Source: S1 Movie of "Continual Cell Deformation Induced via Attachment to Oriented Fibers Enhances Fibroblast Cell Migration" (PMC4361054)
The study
The authors culture adult human dermal fibroblasts (CF29) on flat spun-cast PMMA films or on parallel electrospun PMMA microfibers (about 8 µm in diameter). They compare migration, cell and nuclear shape, focal adhesions and myosin IIA over several days. Cells are either released from a small agarose droplet or plated directly.

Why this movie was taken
It is the day 1 fiber recording in a set of four (fibers or flat film, day 1 or day 4). It is a single grayscale panel of live cells. The signal is probably DiD, a membrane dye used to stain the cells before they were put in the droplet; the dye is not stated for this movie. Faint, nearly horizontal lines are probably the fibers, probably fibronectin-coated; the bright crowded mass at right is probably the droplet. The methods describe a 10x objective and images every 15 min for 60 min, but the file has about 13 distinct frames, so its interval is uncertain. No clock or scale bar is visible in the frames supplied.

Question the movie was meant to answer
How do fibroblasts on fibers move and change shape at day 1, for comparison with flat film and with day 4?

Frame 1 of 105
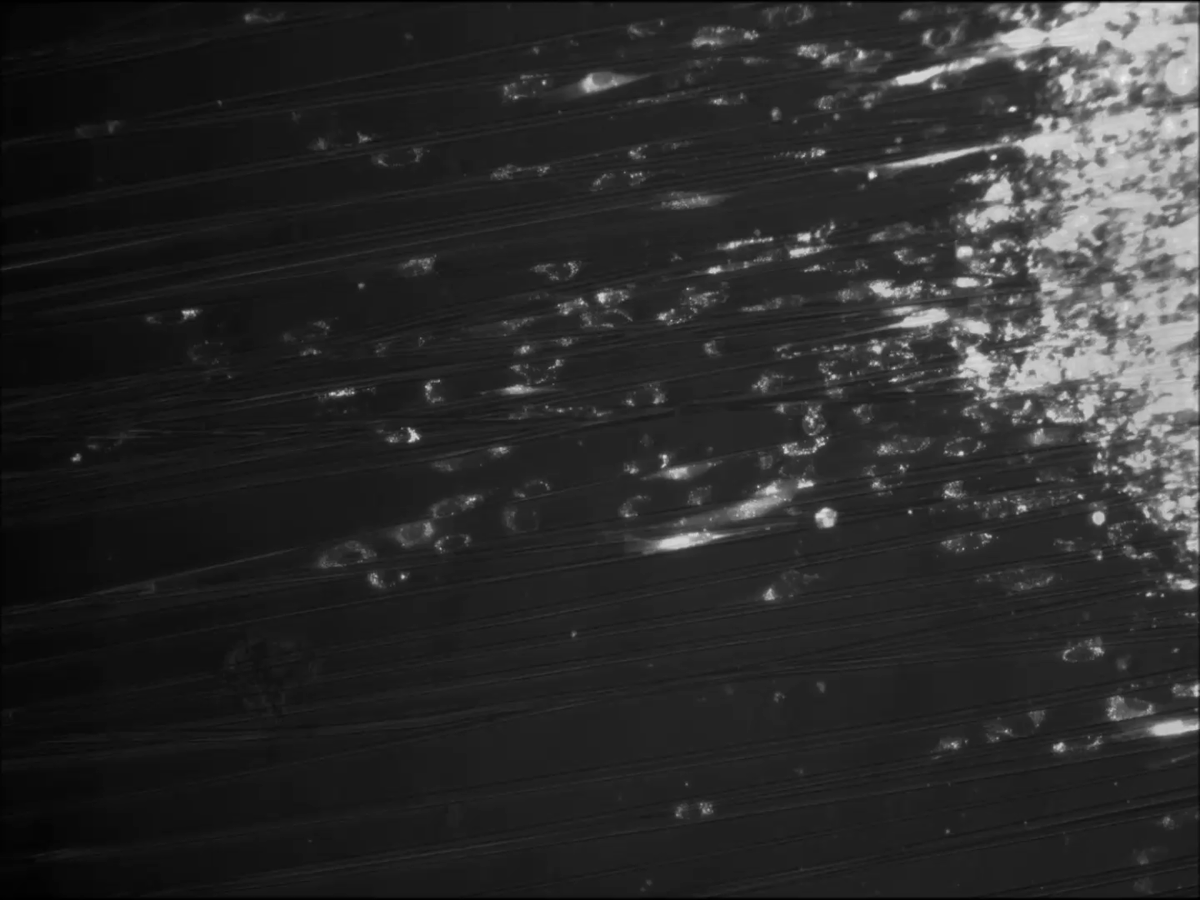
Human dermal fibroblasts are spreading out of a crowded source, probably the agarose droplet, onto roughly parallel PMMA fibers. A migrating fibroblast generally pushes its front forward by actin polymerization, grips the matrix through integrin-based focal adhesions, and uses myosin IIA contraction to pull its body and release its rear. A fiber about 8 µm wide offers a narrow, curved track, probably coated with fibronectin, so adhesions and stress fibers tend to line up along it (contact guidance). The movie tests how that constraint shapes movement and cell form at day 1, before comparison with flat film and day 4.

Outgrowth is already under way: cells are packed at the source, thin out with distance, and a few lie far ahead as scattered individuals. Several strongly stained cells are long spindles parallel to the fibers, two reaching out from the edge of the mass, as contact guidance predicts. Most others show only granules around a dark oval, probably dye taken up into endosomes and lysosomes around an unstained nucleus; their thin edges may be too faint to see, so their true length is uncertain. A few compact round cells are probably poorly attached, dividing or dying. One frame cannot show speed or direction.

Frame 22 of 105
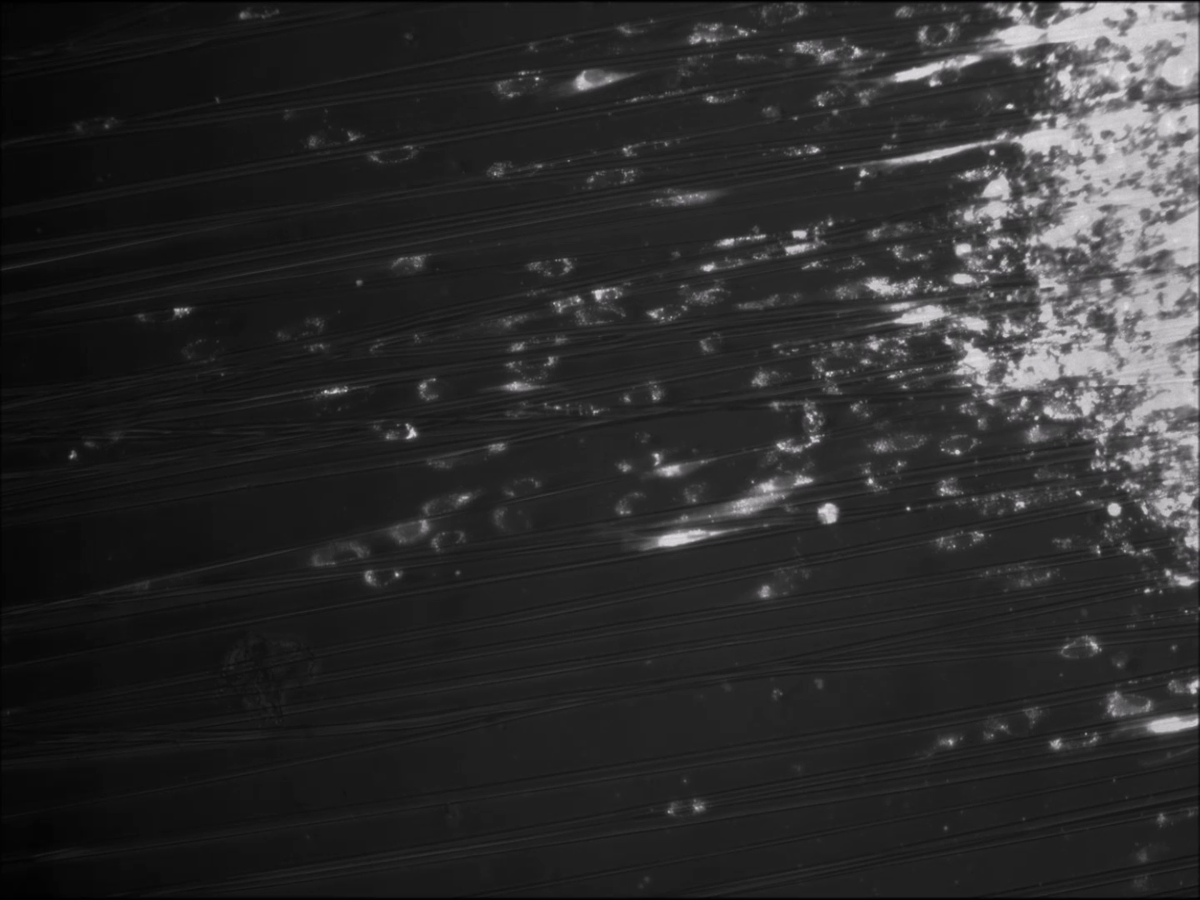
The fibroblasts are already creeping outward along the fibers. The stained cells, the mass and stuck dye specks first share one small shift, which should not be read as migration. The fiber lines do not take part in it, so they probably come from a separate or reused picture. Relative to the specks, most granule-ringed cell bodies have still moved away from the source, typically by up to a tenth of their visible length, the isolated cell near the lower edge by about a sixth and the fastest by about a quarter. This interval holds a single new picture, probably 15 min later. Movement across the fibers is close to zero, as contact guidance predicts. The spindles leaving the mass keep their length and alignment and advance little, suggesting established adhesions with slow protrusion and rear release, although faintly stained leading edges could advance unseen.

A compact round cell beside the source moves the other way, back toward the mass by about its own diameter; another round cell ahead of it shifts slightly the same way. Both stay round, so loosely held cells carried by the medium are a better guess than crawling, and this favours weak attachment over the other explanations offered earlier, without excluding division or death.

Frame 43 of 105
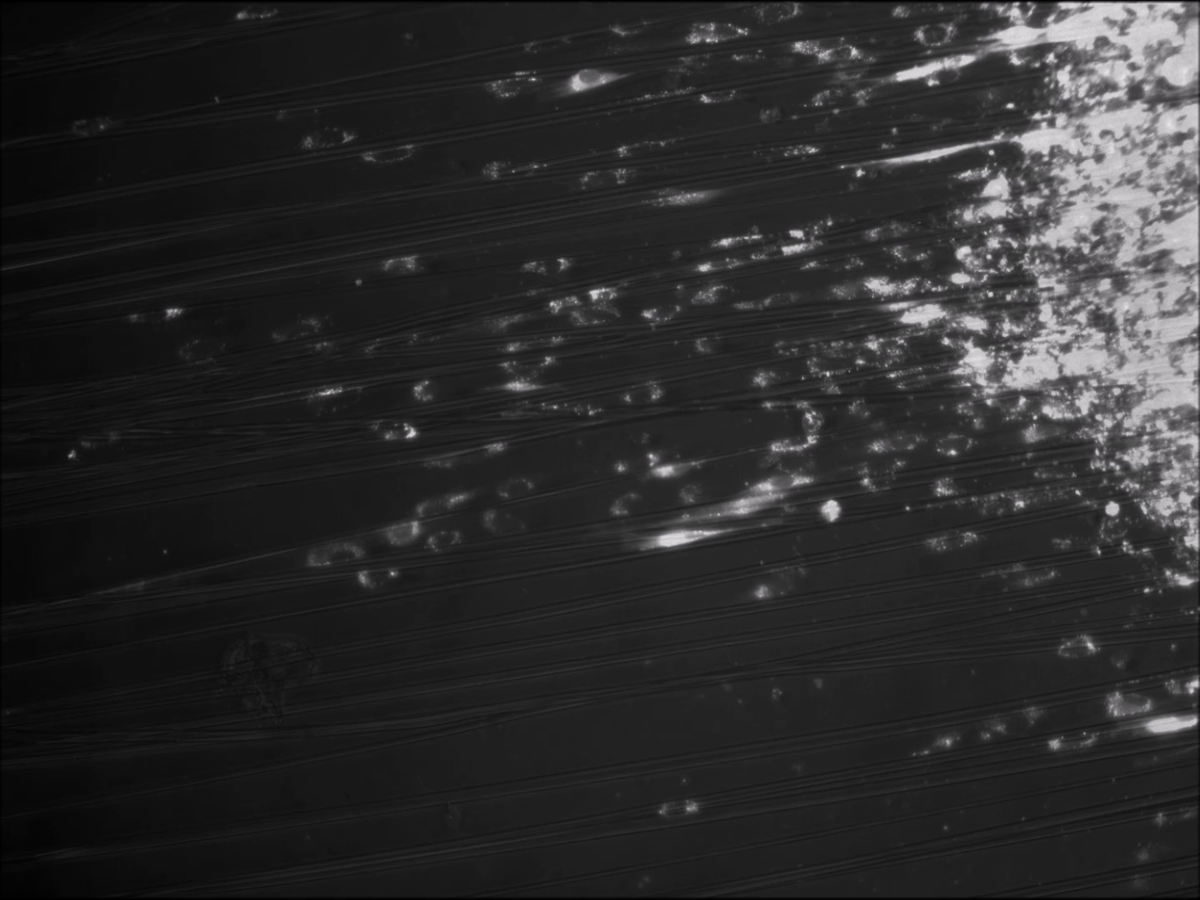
Individual fibroblasts keep creeping outward along the fibers, at nearly the same pace as before. Many granule-ringed cells ahead of the mass, including the isolated one far from it near the lower edge, have shifted roughly a tenth to a quarter of their visible length away from the source. Stuck dye specks and the bright spindles at the source edge hardly move, so a shift of the field does not explain this. Pace differs between cells: some neighbours barely move, and the cells that advanced most in the previous step are largely the ones that advance most now. Each cell therefore seems to hold its own pace, probably set by its own protrusion and adhesion turnover, rather than being carried in a coordinated sheet.

The granules probably lie around the nucleus, so they report movement of the cell body. Myosin II contraction and rear release probably help bring it forward, but the front is too faint to follow, and a nucleus shifting inside an anchored cell would look similar. The nearly stationary spindles show that alignment alone does not mean fast migration. The round cells stay compact and make no comparable outward advance, still consistent with weak attachment.

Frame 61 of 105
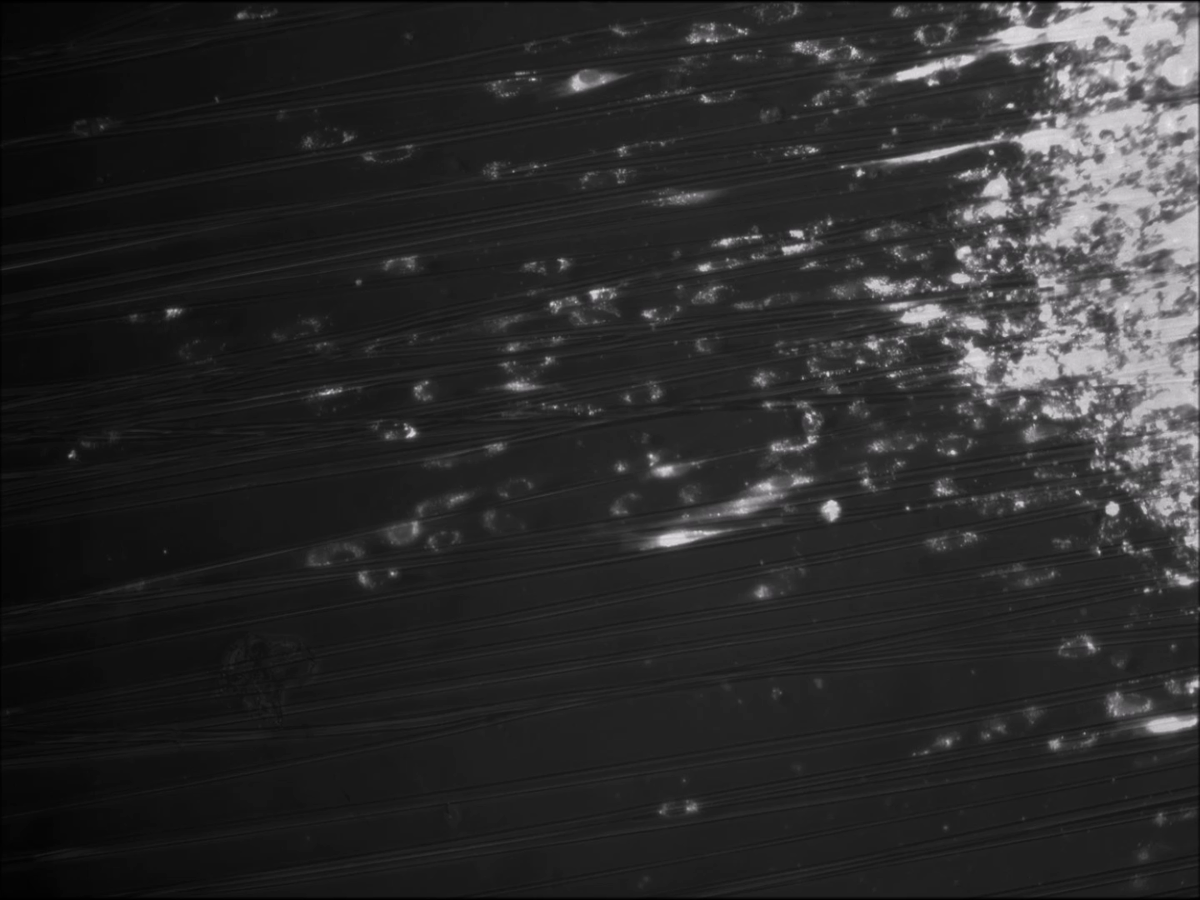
The fibroblasts make no visible progress over this interval. Cell bodies that had crept outward hold their new positions, the spindles at the source edge keep their length and alignment, and the round cells, including the one that moved most earlier, stay in place.

Even the dye granules around each nucleus keep the same pattern. In living cells, endosomes and lysosomes usually shuffle along microtubules within seconds to minutes, so stillness at this scale probably means that little or no real time passed between these two pictures, which fits a file that repeats many of its frames. A pause in which every cell stopped at once is less likely, because the earlier steps were uneven from cell to cell. This interval therefore gives no evidence that adhesions have locked or that migration has stopped, and it neither confirms nor reverses the outward creep.

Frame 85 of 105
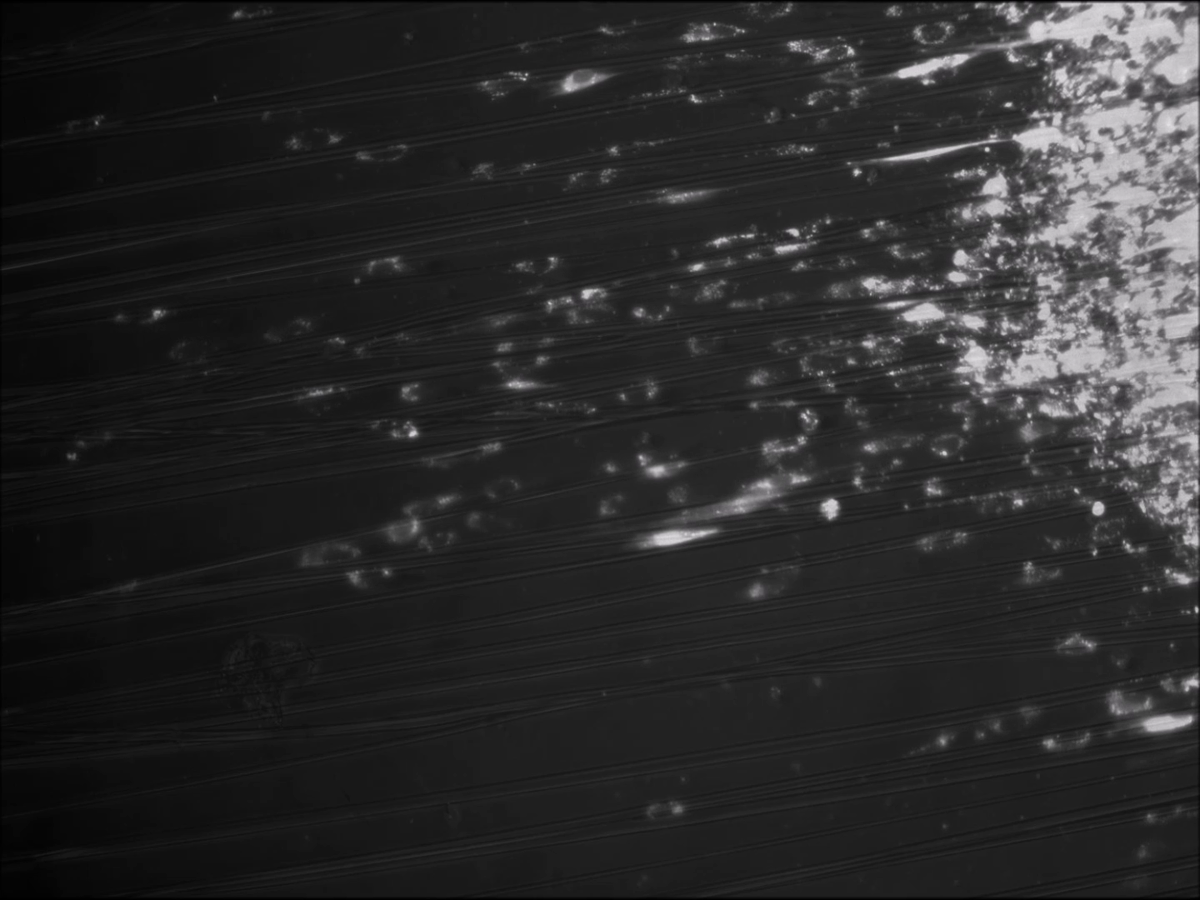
Individual fibroblasts go on creeping outward along the fibers at about the same pace, and the dye granules rearrange again, which supports reading the previous stillness as repeated frames rather than a pause. This interval holds two new pictures, probably 15 min apart, so the larger advance reflects more time rather than a burst. Many granule-ringed cell bodies, the isolated one near the lower edge among them, advance by about a third of their visible length, the fastest by about two fifths. Other cells nearby, the stuck specks and the anchored spindles at the source edge scarcely shift. One granular cell below the mass instead draws in on its outward side: a string of granules running along a fiber, nearly half of its visible length, collapses into a bright knot beside the body. A protrusion or adhesion there may have failed, although the string could belong to an overlapping neighbour.

The same cells remain fast and the same ones slow, so pace looks like a lasting property of each cell, with the fiber setting the axis but not the speed. The cycle of protrusion, contraction and rear release behind it is not resolved.

The small round cell beside the source now moves outward by about its own diameter, while the other round cell stays put. That reversal weakens my earlier guess of simple transport by the medium; a loose tether, or an unseen cell pulling on it, is also possible.

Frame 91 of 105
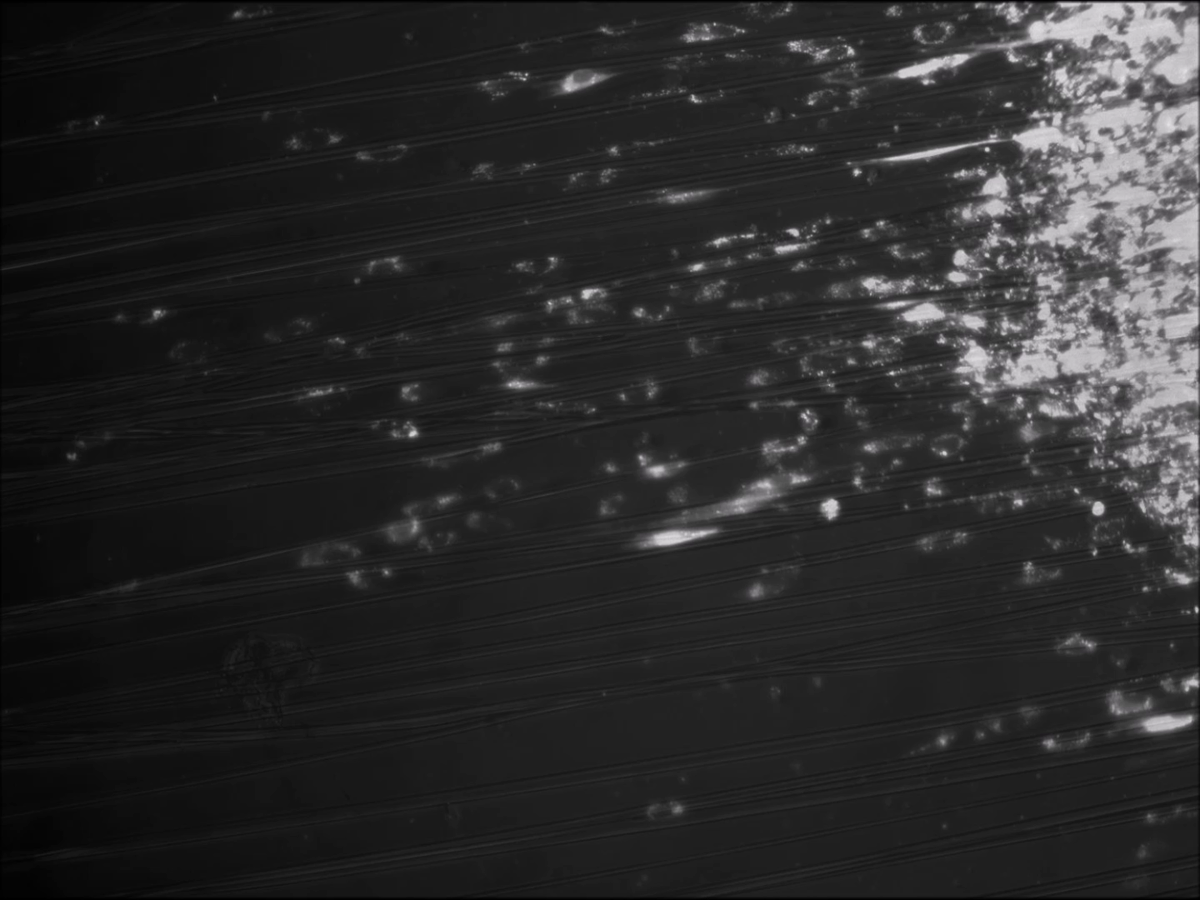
The fibroblasts do not visibly change over this interval. Granule-ringed cell bodies along the fibers, the anchored spindles and both round cells keep their positions, and the dye granules hold the same pattern around each nucleus, including in the cell below the mass that had drawn in its outward side. As in the earlier still interval, this is the same picture shown again: each picture in the file so far has been held for 21 frames, so no biological time passes between these two.

The interval therefore cannot show whether the cells that had just crept outward keep going, whether the retracted cell spreads again, or whether the small round cell is tethered or drifting. The earlier reading stands: cell bodies advance along the fiber axis, each at its own fairly steady pace, probably set by its own adhesion turnover.

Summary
Human dermal fibroblasts leave a crowded source, probably the agarose droplet, as individuals along PMMA fibers. Contact guidance probably lines their adhesions and actin up with the fiber; in other aligned-fiber systems it persists even without myosin II activity (PMC5662575). Actin pushes the front forward while myosin II contraction and rear release bring the body along, but this movie labels none of these molecules.

Outgrowth was already under way at frame 1. The file holds five pictures, each held for 21 frames, which matches imaging every 15 min for 60 min, so frames 1, 22, 43, 64 and 85 are probably 0, 15, 30, 45 and 60 min. Granule-ringed cell bodies crept outward in every one of the four steps, at a nearly constant pace for each cell. Frame 61 repeats frame 43, and frame 91 repeats frame 85, so the still intervals are not pauses. Over the hour the isolated cell near the lower edge moved about 0.7 of its visible length and the fastest cell about one length. Between frames 43 and 64 one granular cell drew in its outward side. Bright spindles at the source edge barely moved, so alignment did not guarantee advance.

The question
The movie answers partly. At day 1, fibroblasts on fibers move slowly, individually and almost only outward along the fiber axis, with steady pace in each cell but large differences between cells. Cells farther from the source tended to move more than those next to it. Comparing frames 1, 22, 43, 64 and 85 shows this best, especially in the isolated cell.

Shape is answered less well. Frames 1 and 85 show aligned spindles that largely keep their form, but most cells reveal only perinuclear granules that rearrange, and their thin edges are unseen. Nuclear movement inside an anchored cell could explain part of the apparent migration. Without a scale there is no speed in micrometers, and this movie alone cannot supply the comparison with flat film or day 4. The fiber lines stay fixed while all stained objects share small shifts, so movement has to be judged against stuck dye specks.

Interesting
1. Fibers permit travel both ways, yet nearly all moving cell bodies go outward, including the isolated cell without visible neighbours (frames 1 to 85). In the day 1 flat-film recording most cells also move away from their source, fanning out sideways, so the outward bias is not special to fibers, while the confinement to one axis fits fiber guidance. Persistent polarity from leaving the crowd, or a long-range cue, could explain the bias; crowd pressure alone seems unlikely. Confidence in the bias is high, in its cause low. Test: track cells seeded sparsely on fibers, with and without a source.

2. Strongly, diffusely stained spindles at the source edge hardly move, although a similarly stained cell farther out advances with its neighbours. Stronger anchorage or damage is possible, so staining alone does not predict motility. Confidence is low because few cells are involved. Test: a viability dye plus live paxillin imaging.

3. The small round cell beside the source moves toward the mass by frame 22, then most of the way back by frame 85, while the other round cell shifts by only about a third of its diameter. A tether, a pulling neighbour or fluid motion could cause this. The movement is clear, its cause uncertain. Test: membrane imaging at high magnification during gentle controlled flow.

